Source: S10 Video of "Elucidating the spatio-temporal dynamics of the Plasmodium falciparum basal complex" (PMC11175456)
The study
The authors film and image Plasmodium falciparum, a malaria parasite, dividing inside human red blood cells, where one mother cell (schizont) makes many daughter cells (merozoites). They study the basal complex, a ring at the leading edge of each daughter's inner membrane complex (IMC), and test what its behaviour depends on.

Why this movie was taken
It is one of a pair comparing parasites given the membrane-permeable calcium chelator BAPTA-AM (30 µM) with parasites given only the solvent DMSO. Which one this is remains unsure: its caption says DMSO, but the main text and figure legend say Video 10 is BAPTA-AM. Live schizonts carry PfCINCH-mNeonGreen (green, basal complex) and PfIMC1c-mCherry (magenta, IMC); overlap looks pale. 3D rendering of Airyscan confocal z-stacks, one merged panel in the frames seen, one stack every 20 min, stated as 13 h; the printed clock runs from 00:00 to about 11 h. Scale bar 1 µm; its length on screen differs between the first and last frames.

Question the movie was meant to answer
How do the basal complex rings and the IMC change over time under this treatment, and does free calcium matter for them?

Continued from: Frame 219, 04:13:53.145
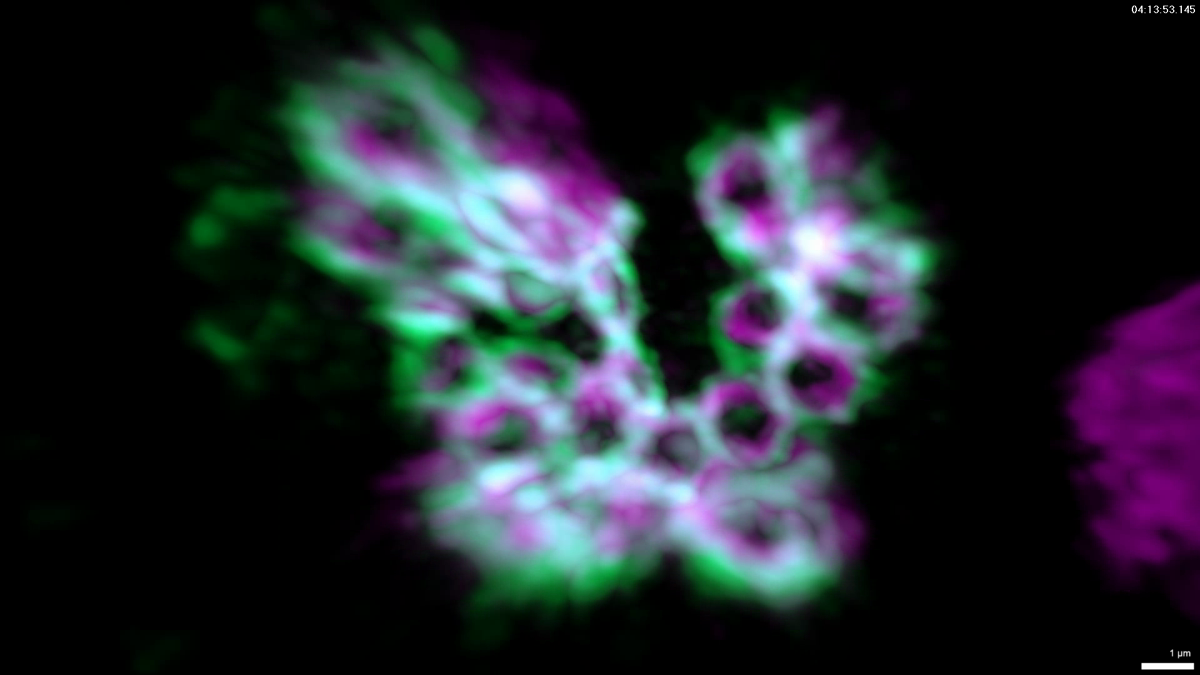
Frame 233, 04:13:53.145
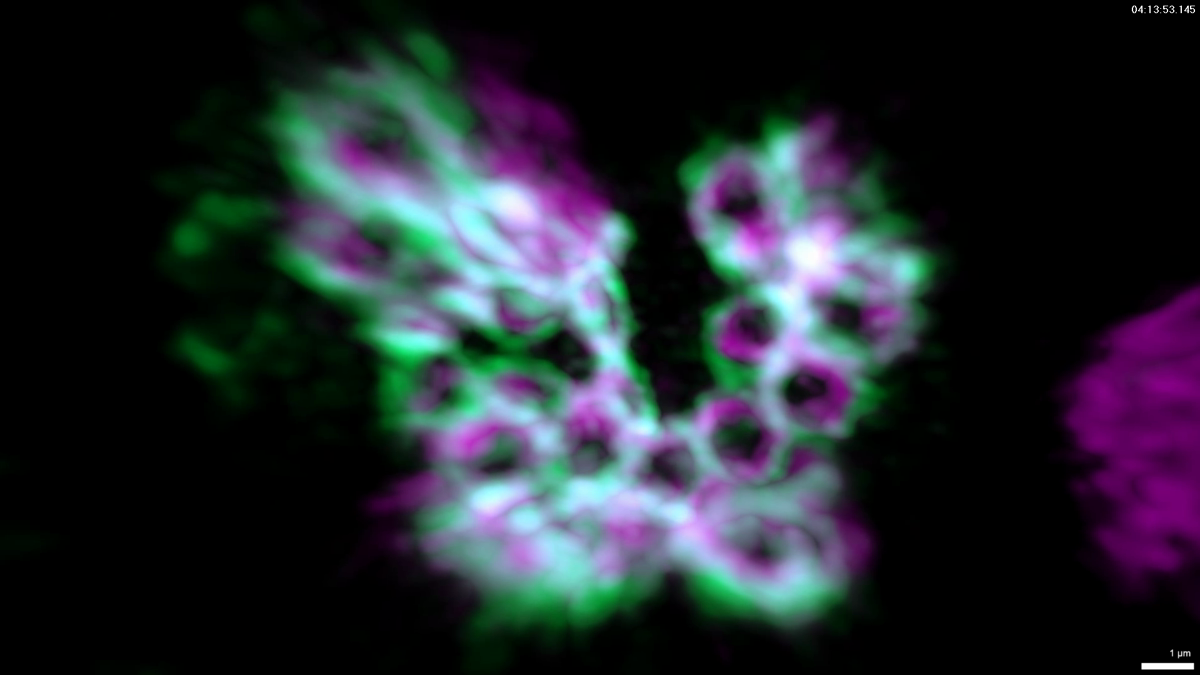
The parasite has not advanced here: the clock stays at 04:13:53 while the rendered view tilts a little and enlarges by about 2%, so this is the same schizont seen from a slightly different angle. No growth, constriction or movement of daughters can be read from it.

The tilt does help with structure. The chain and outer-cluster PfCINCH rings keep their dark centres, supporting open basal complexes. Inside several rings, the mCherry-only crescents shift slightly against the PfCINCH rim, and one ring beside the far-side group reveals a crescent across its pale opening. That parallax supports PfIMC1c lying at a different depth from the ring, as expected for an IMC wall trailing its leading edge. The far-side daughters barely change, so this small tilt cannot show how much of their stretched shape is axial blur. The cleft persists, so it is not produced by one viewing angle. The treatment remains undetermined.

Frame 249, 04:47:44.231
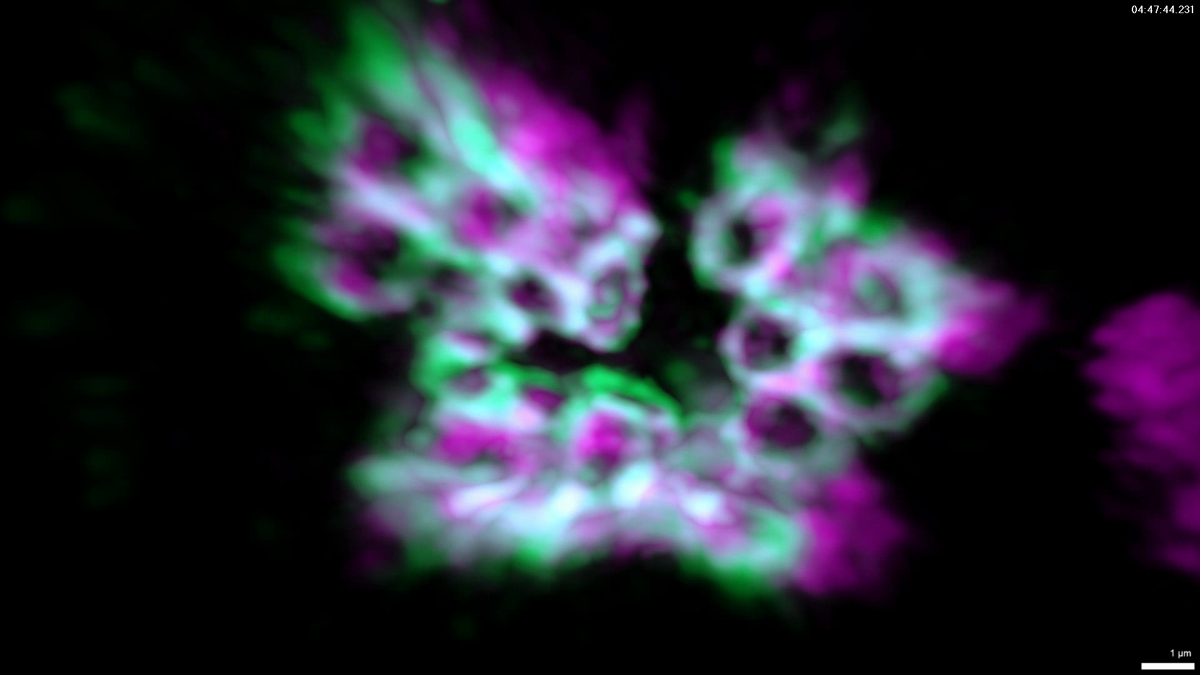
The daughters' basal complexes remain open while more of the IMC behind them comes into view. PfIMC1c-only lobes project outward from the outer cluster by 04:31 and, larger at 04:47, from that cluster and the near-side group, while a PfCINCH-rich edge of the near-side group faces the central space. This suggests that at least these daughters point their growing bases inward, probably toward an unlabelled residual body, although schizont rotation could also expose the lobes.

That central space has branched: by 04:31 a gap opens between far-side and near-side groups, and it widens by 04:47. The arc of rings at the cleft's inner end blurs, so some links may have moved out of focus rather than broken.

Several outer-cluster PfCINCH rings are still about as wide as at 04:14, weakening the early-constriction reading. Pale haze fills one opening at 04:31 and a differently placed one at 04:47, so there is no progressive, coordinated closure. The treatment remains undetermined.

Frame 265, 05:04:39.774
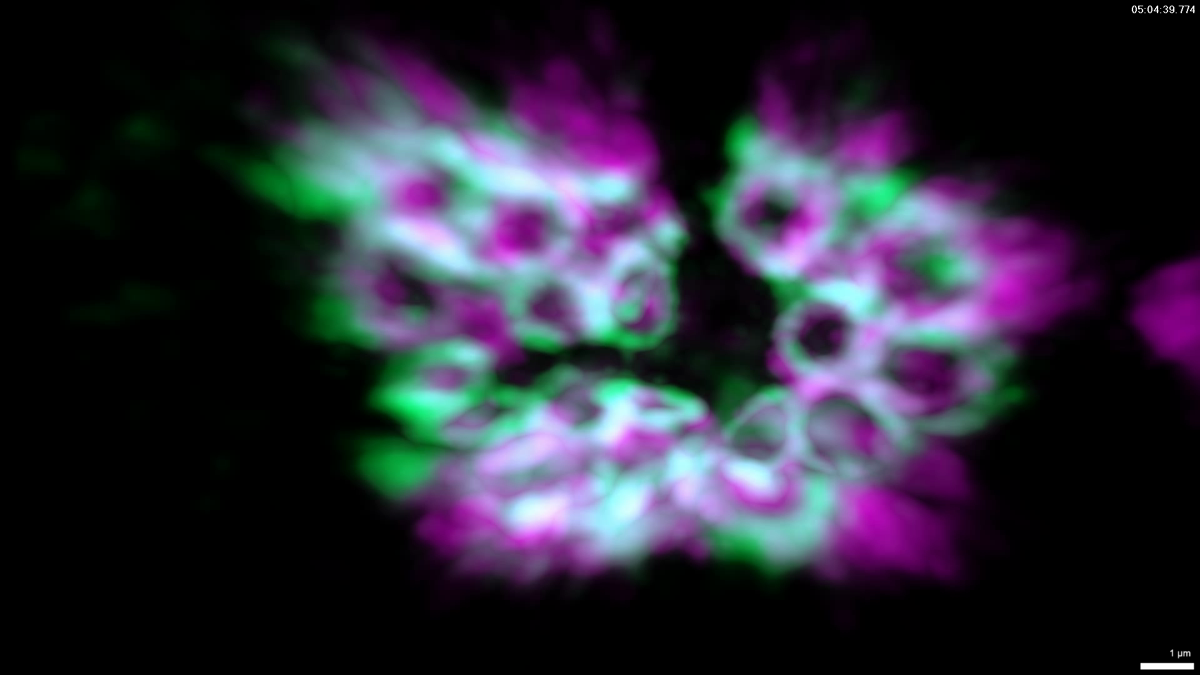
The daughters now look like a rosette, with open basal complexes facing a shared centre and their IMCs radiating outward. PfIMC1c-only lobes fringe all three groups at 05:04, including the outer ends of the far-side daughters, which extends the bases-inward arrangement I inferred at 04:47 to most of the schizont. In other work, late daughters stay attached to a central residual body. That is probably what fills the dark space here, though it is unlabelled.

The PfCINCH-rich edge of the near-side group has resolved into flattened ovals, so it was probably rings seen nearly side-on. Where that group meets the outer cluster, haze has given way to two thin-rimmed open rings, which supports lost focus rather than broken links. A turn of the schizont could explain both changes.

The clearest outer-cluster rings keep their width. One far-side ring still encloses a small inner loop, which could be IMC or another daughter at a different depth. It has not progressed toward closure, and the treatment remains undetermined.

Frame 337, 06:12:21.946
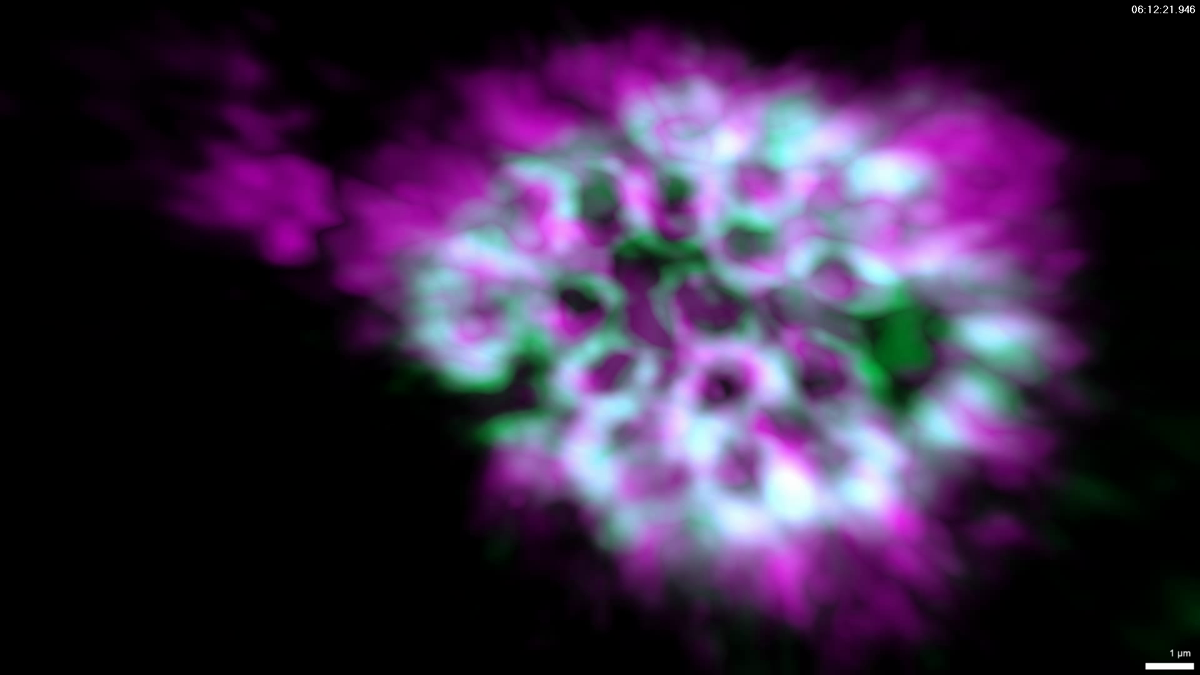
The daughters have converged into one compact rosette, with open basal complexes facing us and PfIMC1c-only IMC walls fringing nearly the whole circumference. The three groups persist through 05:38; by 05:55 rings crowd into what had been an open central space, and the clefts are largely gone. The rendered view also spins by about 150° in its own plane while the clock is stopped, carrying the surrounding debris with it, so near and far refer to the new view from here on. Allowing for that spin, the rings bordering the central space keep their order. This favours daughters closing in on their shared centre over a wholesale turn of the schizont, although a modest tilt could add to it.

Before this, the far-side ring with an inner loop cleared to a wide, round opening by 05:21, so the loop was probably an overlapping structure rather than a closing step. At 06:12 many rings keep dark centres, with no sign of coordinated closure.

Diffuse PfCINCH and PfIMC1c signals appear in the central space at 05:38, and from 05:55 to 06:12 a PfCINCH patch fills a gap among the daughters. These may be protein in shared cytoplasm or residual body, or food-vacuole autofluorescence; no ring has clearly lost PfCINCH. The treatment remains undetermined.

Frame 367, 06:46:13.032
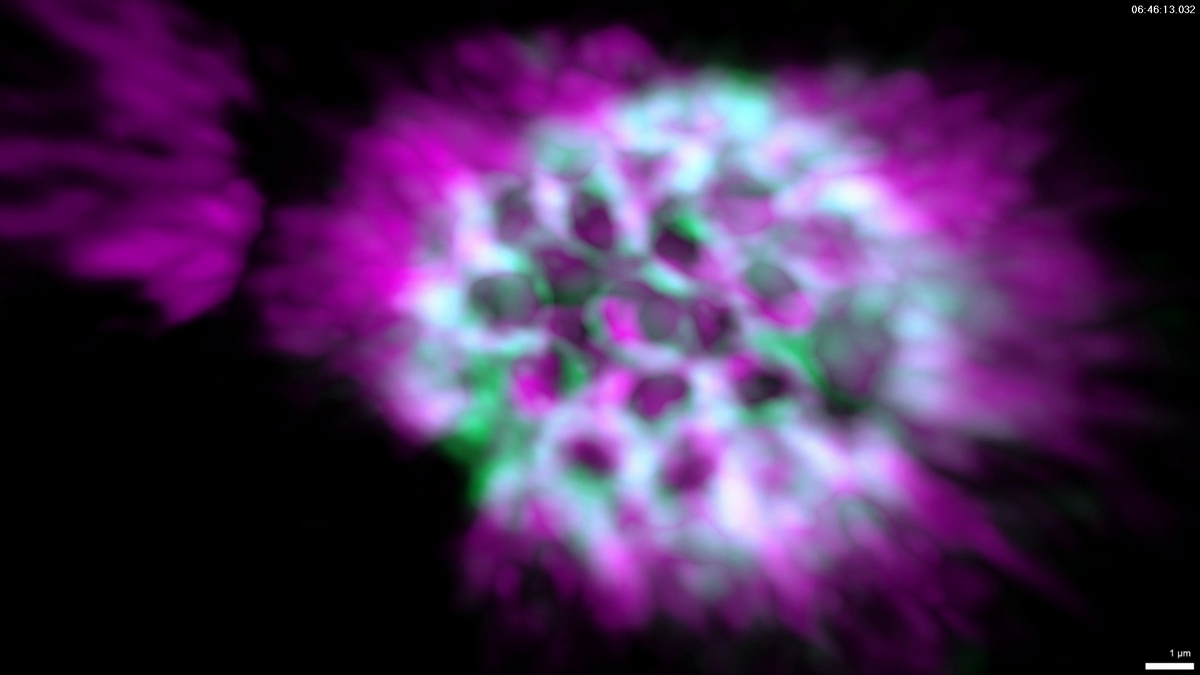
The daughters have packed into a near-continuous mosaic with their basal complexes still open. By 06:29 the irregular gap in the middle of the rosette has been replaced by thin-rimmed compartments, and by 06:46 many neighbouring PfCINCH rings share borders and look polygonal. That fits compliant rings pressed together around shared cytoplasm, although a turn of the schizont could also align them.

PfIMC1c forms crescents on one side of several openings, probably IMC walls seen obliquely. One opening on the near side is filled with mCherry at 06:29 but darker by 06:46, so filling does not mean sealing. I see no coordinated narrowing.

The PfCINCH-only patch at 06:12 gives way to a darker, then hazy mixed space, which argues against a steadily growing pool of released PfCINCH. A PfCINCH-rich edge now occupies the former notch, perhaps rings seen side-on.

The mCherry fringe lengthens, but the mCherry mass outside the schizont brightens and streaks similarly, so I probably overread the fringe as IMC length; axial blur and display scaling contribute. The treatment remains undetermined.

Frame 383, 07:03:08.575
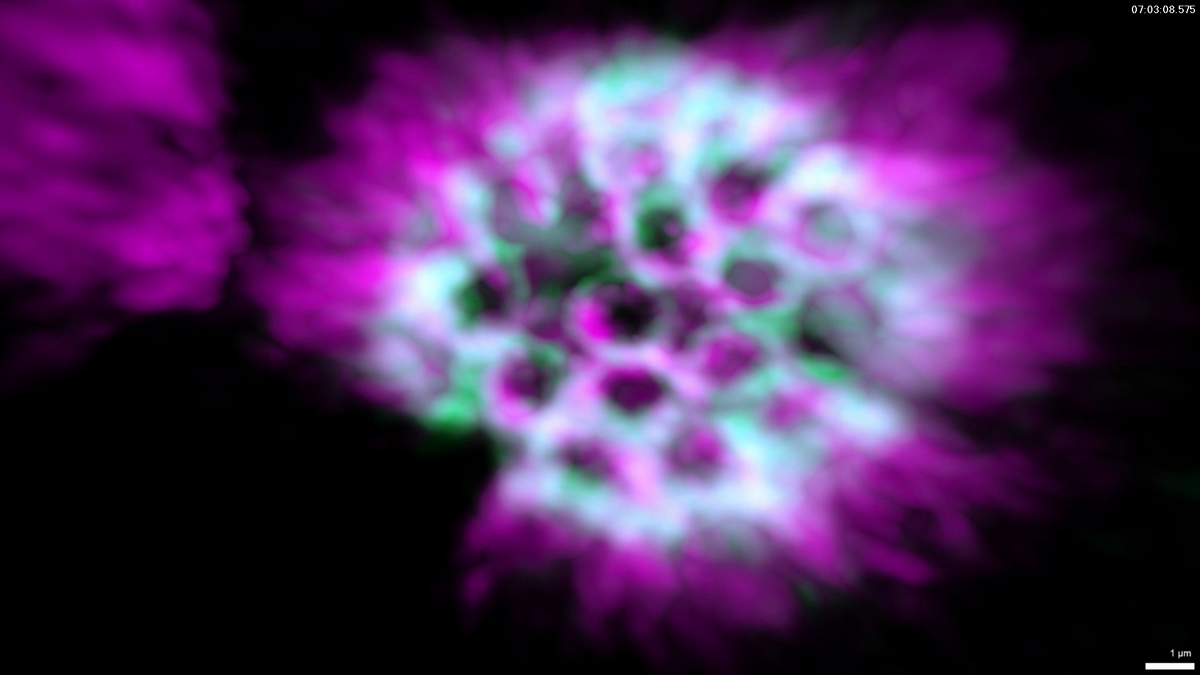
The daughters remain in a tightly packed rosette with open basal complexes, and by 07:03 several in the middle have clearer openings than at 06:46. The compartment there that held haze and a PfIMC1c crescent now has a dark centre, still with a crescent on one side, and a neighbour toward the near side is dark and almost hexagonal. This fits compliant rings held open while pressed together, although a small turn of the schizont could also bring them end-on.

More rims in the middle now carry PfCINCH and PfIMC1c together, probably because the IMC wall lies directly behind each ring in this view. The mCherry mass outside the schizont is also brighter, so I would not infer new loading.

Some openings are smaller or mCherry-filled, and others have blurred into a hazy inner space, but there is no coordinated narrowing. The PfCINCH-rich edge at the notch has shrunk to a small patch, which fits rings turning out of a side-on view better than accumulating protein. The treatment remains undetermined.

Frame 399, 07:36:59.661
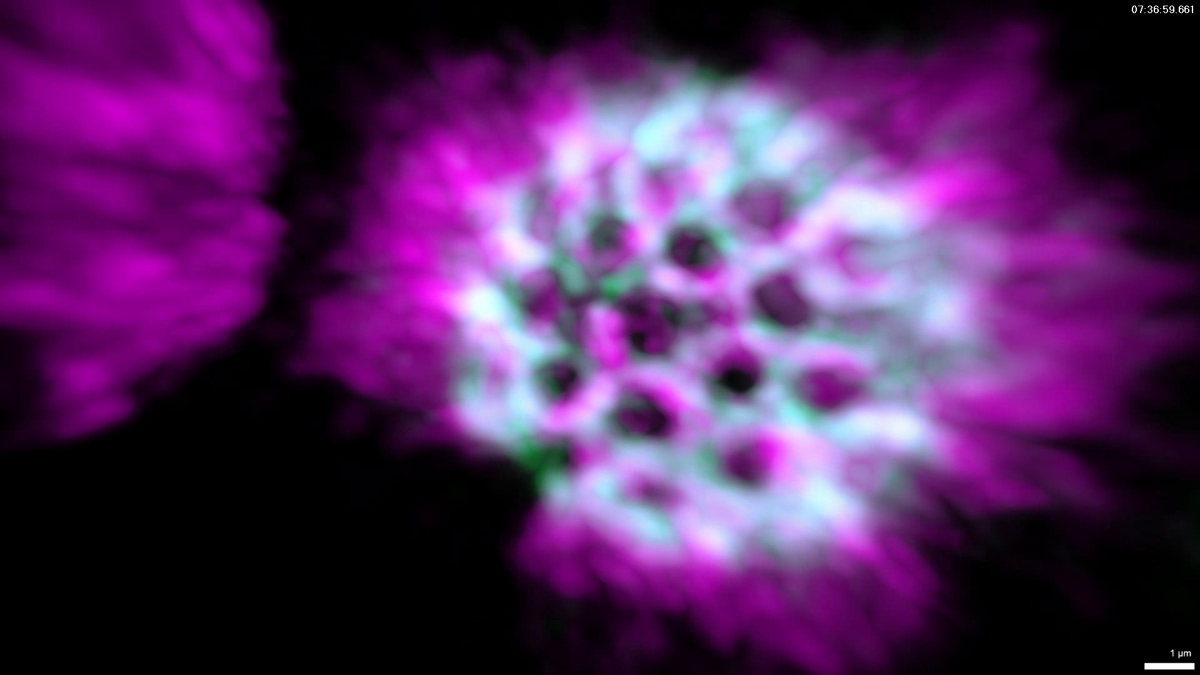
The daughters stay packed in the rosette with open basal complexes, and the hazy inner compartment has resolved into separate rings. By 07:20 clear openings surround that space, and at 07:37 most dark centres persist but look rounder, with broader PfCINCH/PfIMC1c walls between them. That could be early narrowing. However, the changes run in opposite directions: the ring in the middle fills with mCherry haze while a flattened neighbour toward the far side becomes rounder and darker. Small turns that expose different depths of IMC wall explain this better than a synchronous contraction.

A PfCINCH-only patch fills the space between these rings at 07:20, then breaks into thin links by 07:37. Like the patch at 06:12, it does not accumulate, so it is more likely a ring edge or shared cytoplasm passing through view than steady release of PfCINCH from the complexes. The mCherry fringe and the outside mass remain bright together, so new PfIMC1c loading cannot be inferred. The treatment remains undetermined.

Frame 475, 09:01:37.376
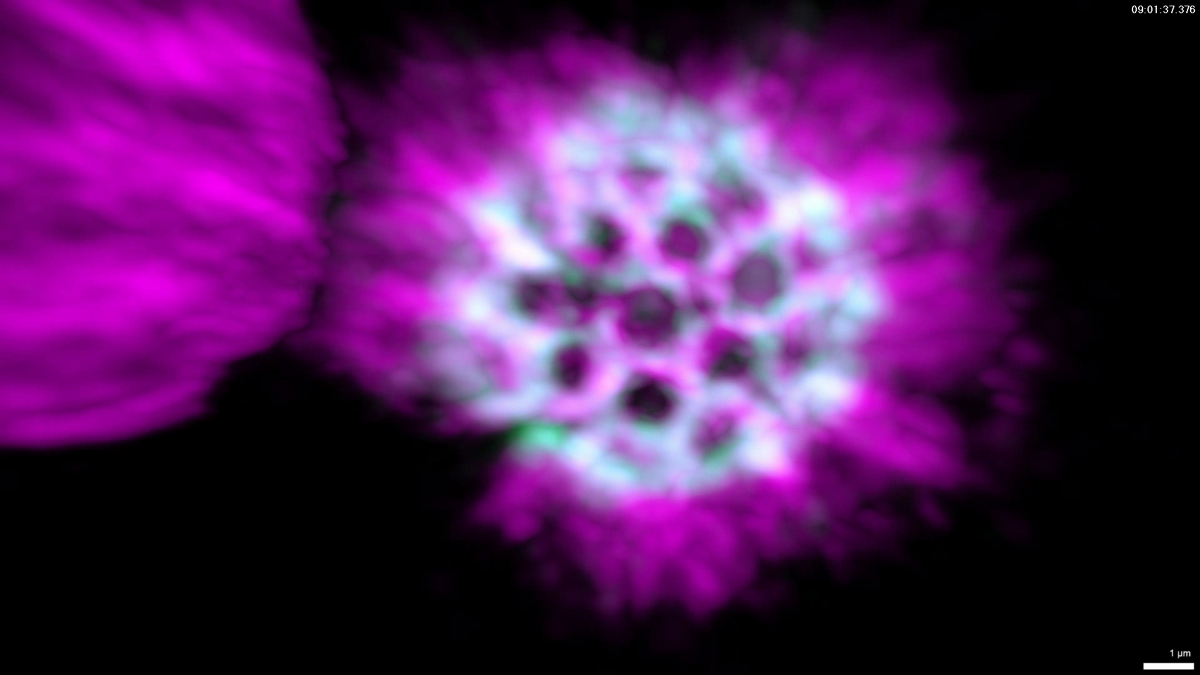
The daughters stay in a round, regular rosette with their basal complexes still open. Between 07:54 and 08:44 the stretched far-side daughters seem to draw in and their PfIMC1c fringe shortens, but about three quarters of the shrinkage happens while the clock is stopped and the rendered view pulls back, so little of it is biological. Once the view steadies, the arrangement barely changes to 09:01.

The central ring, hazy with mCherry at 07:37, becomes a wide, round opening by 08:11 and keeps its width, with evenly spaced neighbours around it. This weakens the early narrowing I considered at 07:37. One far-side opening fills with pale haze by 08:44 but keeps its diameter, so deeper IMC is likelier than closure. The PfCINCH-only links mostly fade, while the notch patch persists without spreading.

In other work rings go from their widest to nearly closed within about two hours (PMC10317984). In the paired movie, on the same clock spacing, the rings lose their openings and merge into bright PfCINCH patches by about 06:30, and rings also close in a DMSO control from another experiment in this study. Closure here has therefore probably stalled, and the imaging light alone is an unlikely cause. That makes DMSO less likely for this cell without proving BAPTA-AM.

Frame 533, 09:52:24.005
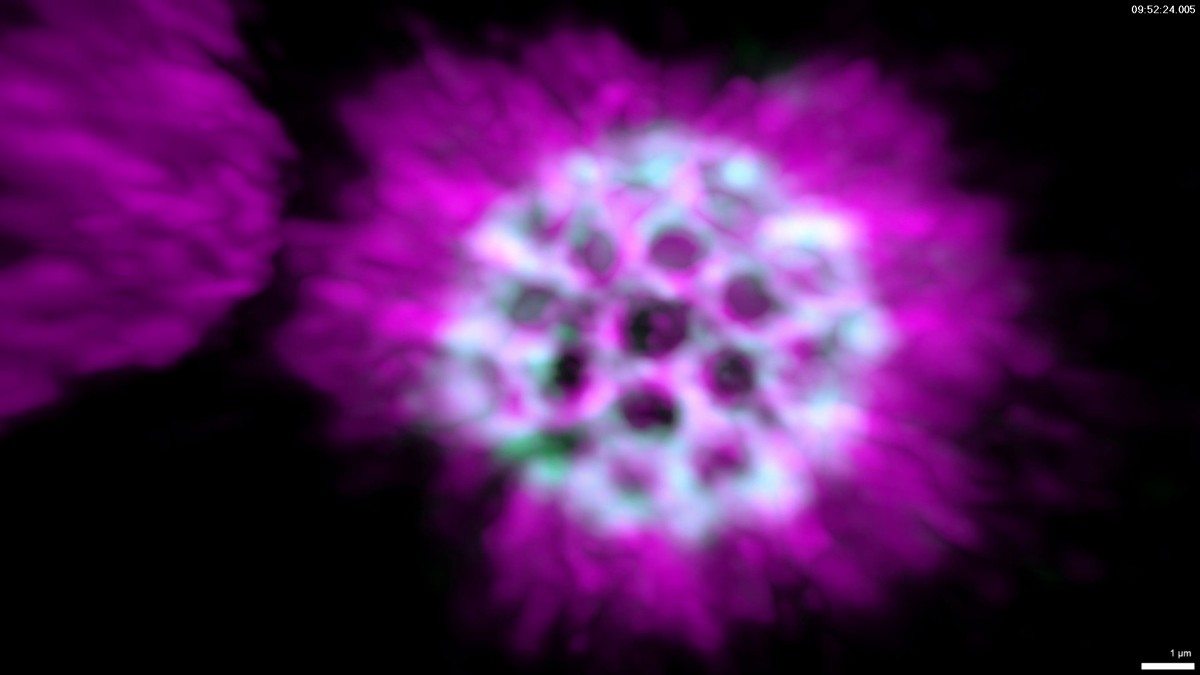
The daughters hold the same rosette for another 51 minutes with their basal complexes open, so there is still no synchronous closure. The central opening persists throughout, although a small mCherry crescent now crosses part of it. Two openings are clearer at the near-side edge, while two toward the far side fill with pale haze. The widest ring beside the center looks narrower and flattened by 09:18, then rounder again at 09:52. These mixed changes fit small turns and local deformation of compliant rings better than constriction, though slow narrowing of that one ring remains possible.

The PfCINCH patch at the notch fades by 09:35 and returns by 09:52, so it is not accumulating as rings dismantle; a ring edge moving through view is likelier.

The PfIMC1c fringe stays bright while the outside mass dims, so display scaling alone does not explain it, but axial blur still prevents reading its spread as IMC growth. The continued openness strengthens the case for stalled development without identifying the treatment.

